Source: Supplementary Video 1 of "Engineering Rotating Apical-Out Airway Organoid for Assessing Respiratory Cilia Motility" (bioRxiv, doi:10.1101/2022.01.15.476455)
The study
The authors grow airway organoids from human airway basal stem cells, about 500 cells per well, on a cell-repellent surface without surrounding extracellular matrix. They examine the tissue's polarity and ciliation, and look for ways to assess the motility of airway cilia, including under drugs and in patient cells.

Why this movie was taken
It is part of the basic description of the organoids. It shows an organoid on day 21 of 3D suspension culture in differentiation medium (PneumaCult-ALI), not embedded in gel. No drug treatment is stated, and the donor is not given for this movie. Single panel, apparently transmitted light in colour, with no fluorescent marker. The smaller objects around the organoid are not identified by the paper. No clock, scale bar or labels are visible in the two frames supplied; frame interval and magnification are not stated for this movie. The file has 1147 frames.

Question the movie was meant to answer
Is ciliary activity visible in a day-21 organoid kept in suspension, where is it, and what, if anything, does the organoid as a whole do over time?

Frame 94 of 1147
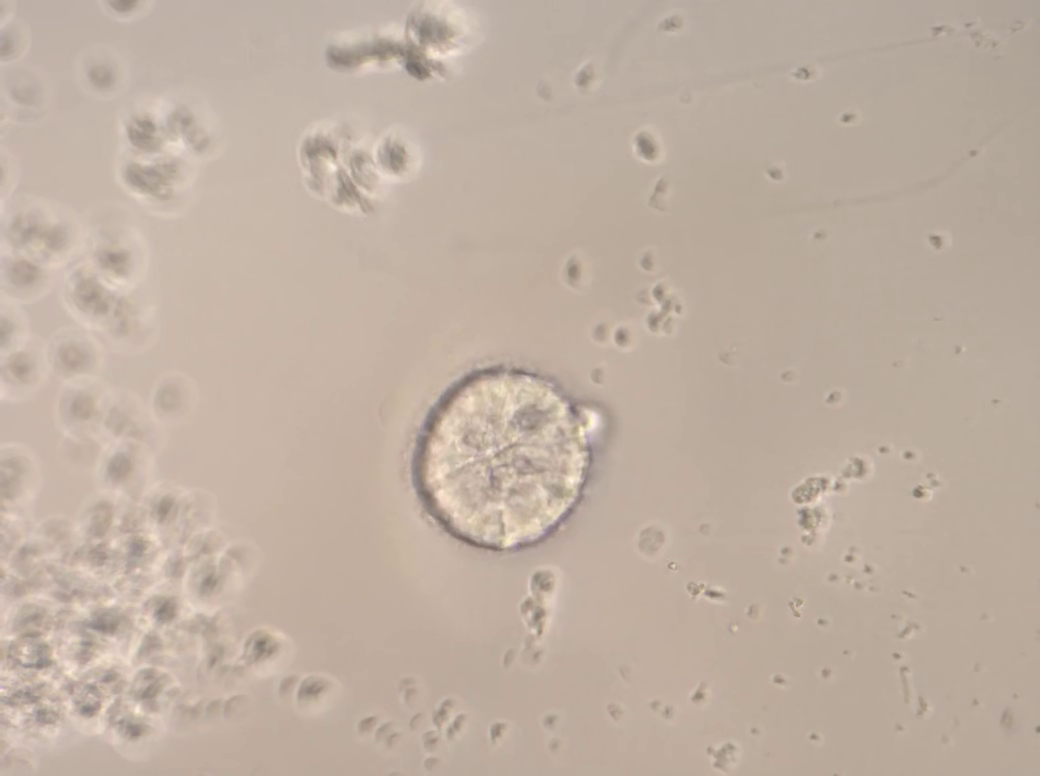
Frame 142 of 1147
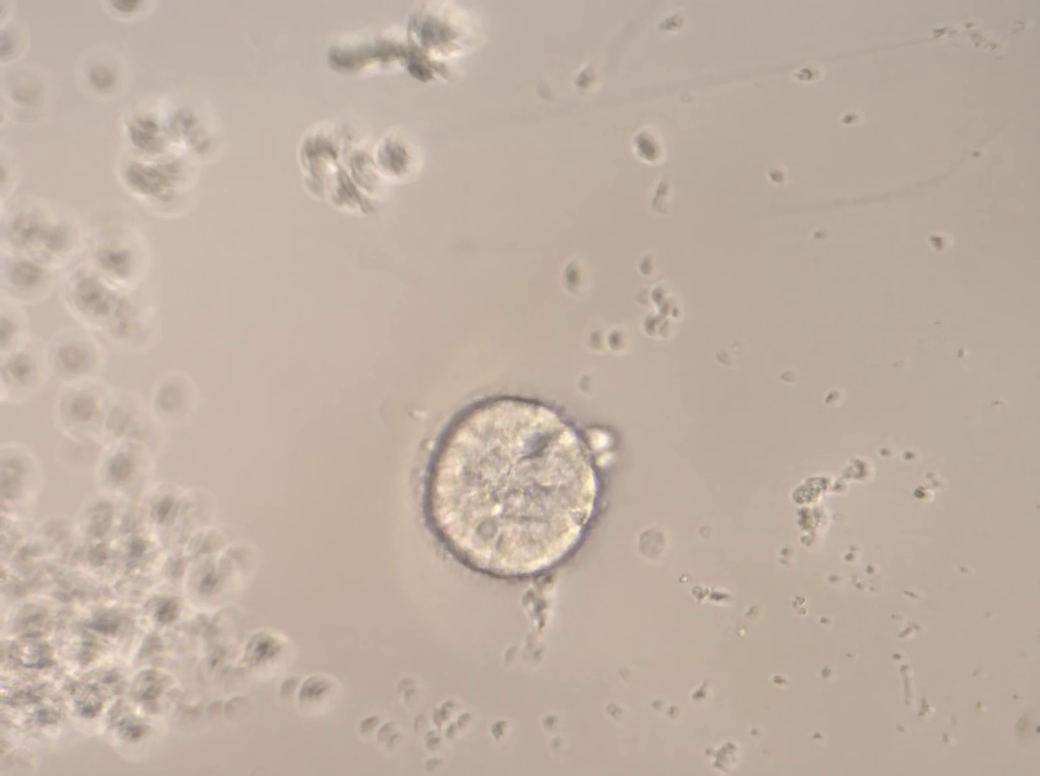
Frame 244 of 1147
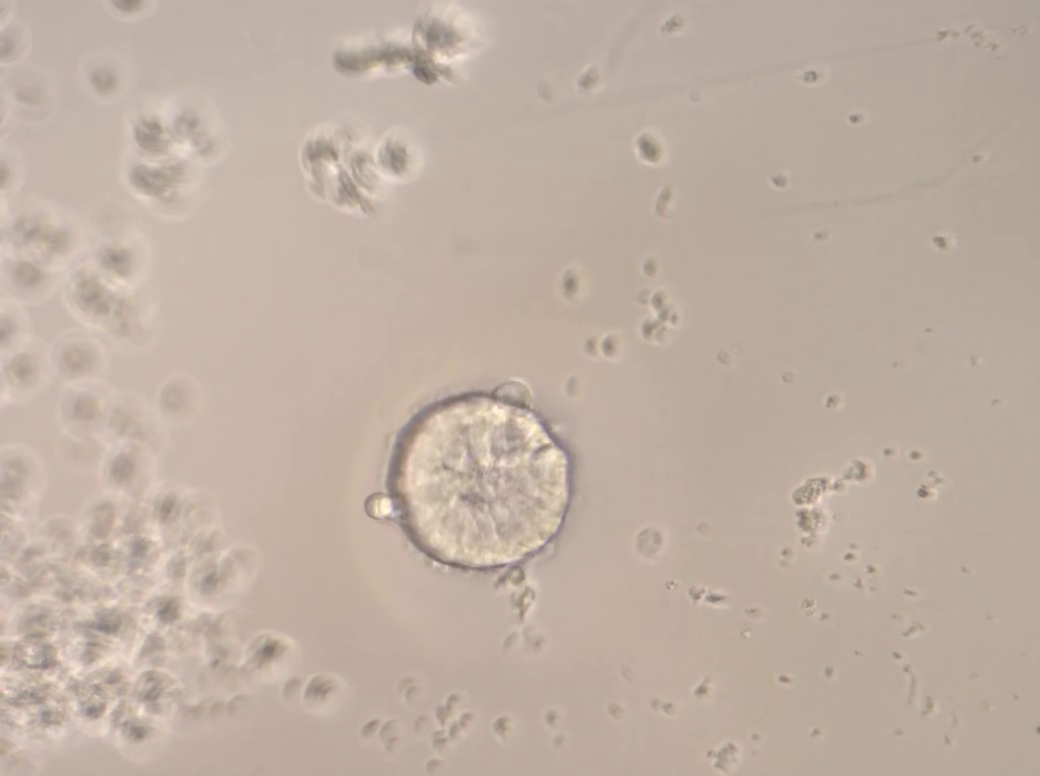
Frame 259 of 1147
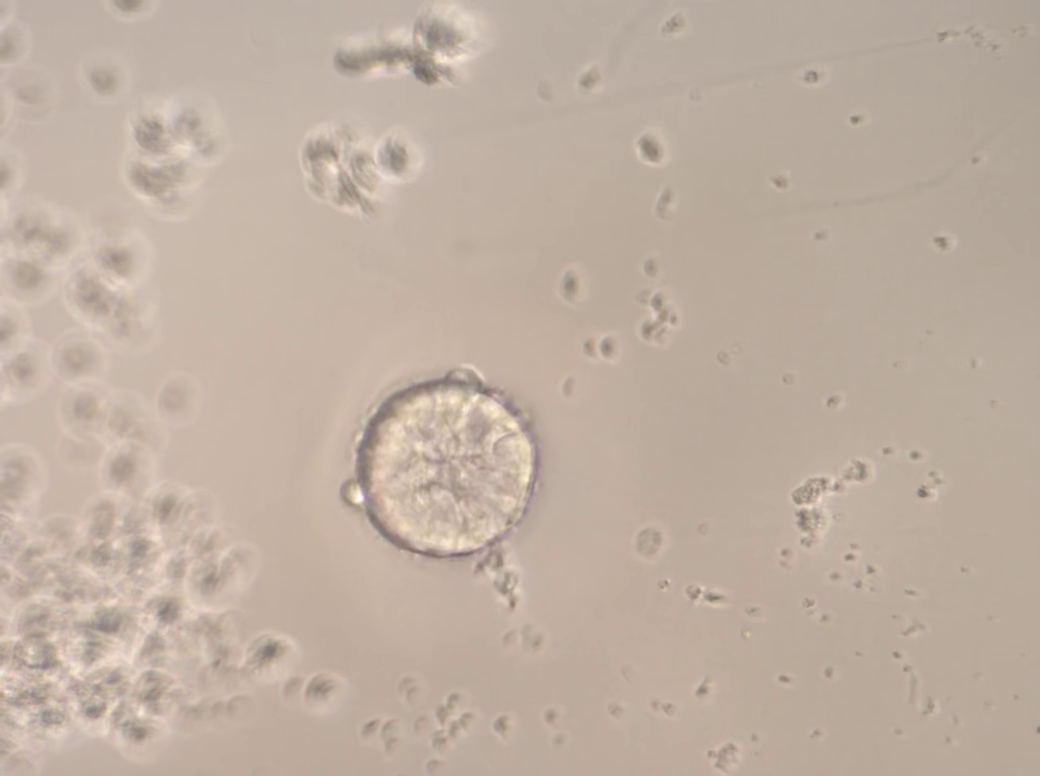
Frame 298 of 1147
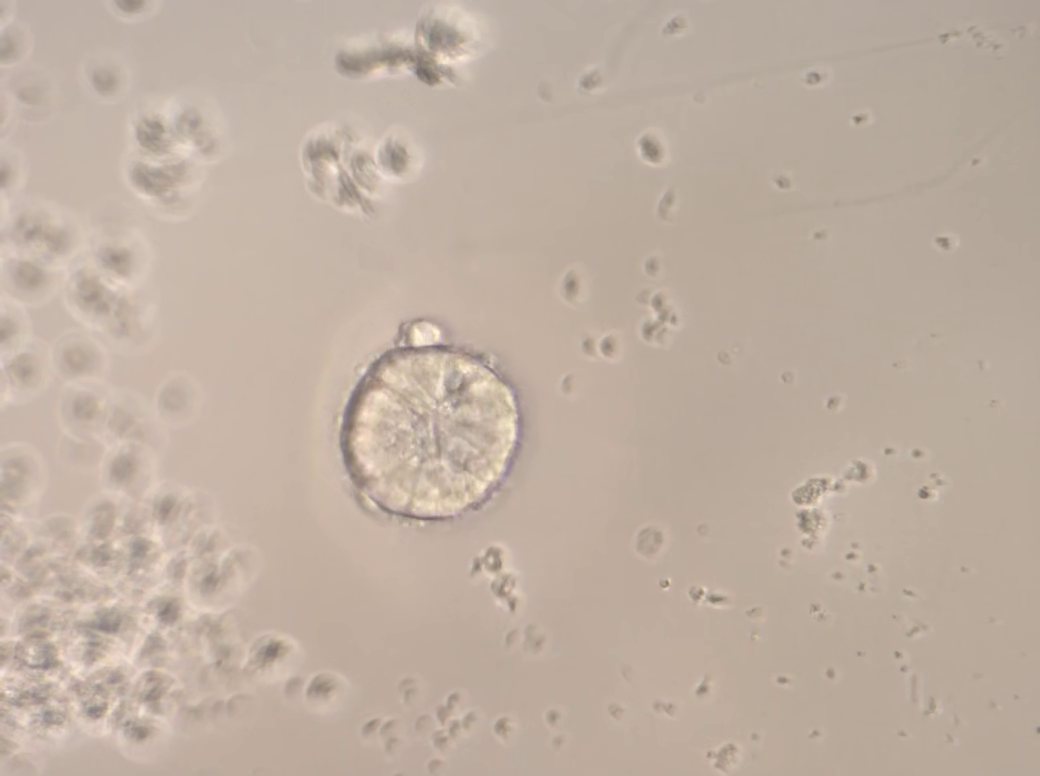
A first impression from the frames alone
The path appears to replay with orientation, as if the tissue carries a fixed thrust map. Seen: matched orientation phases give matching moves. Frames 66-94 and 655-688 advance the same way, 94-142 and 688-739 turn, 164-197 and 754-784 withdraw, 197-230 and 784-819 nearly stall, 230-262 and 819-877 dash off, and 361-436 and 983-1048 reverse. By eye, most headings in the second series are turned clockwise by about 25-60 degrees, similar to the turn of the landmarks. Inference: heading may be set mainly by which ciliated patches face which way, with each patch's strength and beat direction stable over the movie. Stalls and reversals would then be predictable from orientation, not random changes in beating or mainly collisions. Known: rotating swimmers with thrust fixed in the body frame trace loops or helices. Caveat: the stall and dash occur beside the same loose-cell clump in both cycles, so contact is confounded there, but not at the later reversals.

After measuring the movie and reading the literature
A "randomly" swimming airway organoid repeats its own path
One ball of human airway tissue swimming with its cilia, described by its makers as moving at random, turned through the same sequence of poses twice and mostly repeated the same moves (16 of 22 path pieces within 30 degrees), with the second path turned by about the same angle as the tissue itself, so its course seems tied to which way the tissue faces.

An airway organoid with outward-facing cilia swims freely in its well. The authors call this 'random movement' and move on to gel, where rotation is steady. The first reader suspected that the path replays. In this one organoid, over two laps, it largely does. The cause, a fixed map of ciliary thrust, is untested.

I tracked the centre and, separately, asked which frames show the same view of the tissue after any in-plane turn. Poses from frames 1-529 return in order at frames 605-1145, turned clockwise by 32-46 degrees, and match by eye down to the attached cells. Displacements at matched poses correlate at 0.89 after that turn and 0.65 without it; the turn that best fits the path is 44 degrees. No block shuffle of 20,000 does as well. Headings agree within 30 degrees in 16 of 22 moving blocks, 12 of 15 in the first part and 4 of 7 in the second.

Pose, not place, carries the information: at the same spot in another pose, headings do not agree (cosine -0.21); in the same pose more than 40 pixels apart, they do (0.69 in body axes). A clump of loose cells lies beside the organoid for part of both laps. With the clump clear in both laps the correlation is 0.87, and with contact in only one lap 0.93, so contact is not the main cause. The stall stays confounded.

Some results count against a perfect replay. Frames 90-155 (near the clump) and 420-545 (slow) reach only 0.50. Speed matches poorly in frames 1-195, about 0.4. The image match falls to 0.26-0.4 around the later reversal, where heading nevertheless still agrees (f350-420, 0.86).

The simplest reading (inference) is a drive fixed in the body above a uniform floor, which has no preferred compass direction, so equal tilt gives equal moves, turned. Ciliary patches are plausible, since PCD organoids do not rotate and EHNA slows rotation in gel, but weight, shape and attached cells are body-fixed too. It is not a simple helix: it glides almost without turning, then tumbles.

In gel, one organoid's poses also recur (96 of 137 frames), but there is no path to test. Airway biobots are known for loop-de-loop spirals and for movement that depends on cilia layout. What remains new is the replay of irregular motion within one individual. A third lap in an empty well, attached cells removed and cilia mapped, would decide.

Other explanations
1. Random changes in beating ('random movement'): about 3% as the main account. 0 of 20,000 permutations match; some randomness may explain the 6 of 22 poor blocks.
2. Fixed places or well flow: about 3%. Same place, other pose: cosine -0.21.
3. Contact with the loose-cell clump as main cause: about 5%. Clear in both laps r=0.87; clear in one lap only 0.93. It may shape f90-243; the stall (f199-221 vs f793-813) is beside the clump in both laps and stays confounded, and the start of the dash leaves the clump.
4. Body-fixed but not a ciliary map (weight imbalance, shape, attached cells, rolling friction with uniform beating): about 30%. Interior texture moves opposite to translation (|c|=0.58, 160 deg), about 0.28 of its size, as partial rolling could give if the lower half is in focus. Not separable here.
5. Tracking, compression or splice artefact: <2%. Difference peaks near f251, 501, 1001 look like keyframes (inference), which cannot make a turned 600-frame replay.

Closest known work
Nearest, opened in passages: PMC12467051 (AggreBots, 2025). Same: human airway ciliated spheroids on a flat plate, 'progressing spiral motion akin to a loop-de-loop', and placement of active cilia changes path curvature. Left as new: one individual's irregular path, stall-to-dash included, repeating with its 3D pose and turned by the same angle; the passages read give averages of speed and in-plane rotation.
PMC10811512 (Anthrobots, 2023; passages opened). Same: persistent circular and linear movers, correlated with cilia pattern. Differs: population classes over 30 s, no pose-velocity test within an individual in the parts read.
PMC12376695 (passages opened): path statistics.
Abstracts or openings only: PMC8531007, PMC8187229 (helical swimming of ciliates and simulated ciliated spheres); PMC10300678, PMC12910435 (walls, gravity and swimmer orientation).
8 searches found no report of this replay.

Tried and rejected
Place-determined path. Drift or well flow. Chance likeness of two wandering paths (shift, phase-randomised and block nulls). Pure rolling. Contact as main cause. Looped or spliced video. Video 2 as a test of path replay (held in gel). My own earlier 'contact-free r=0.94' is withdrawn: f1-89 is clear only in lap 1; the proper both-laps figure is 0.87. Not accepted: that the stall is predictable from pose, since the clump is beside it both times.

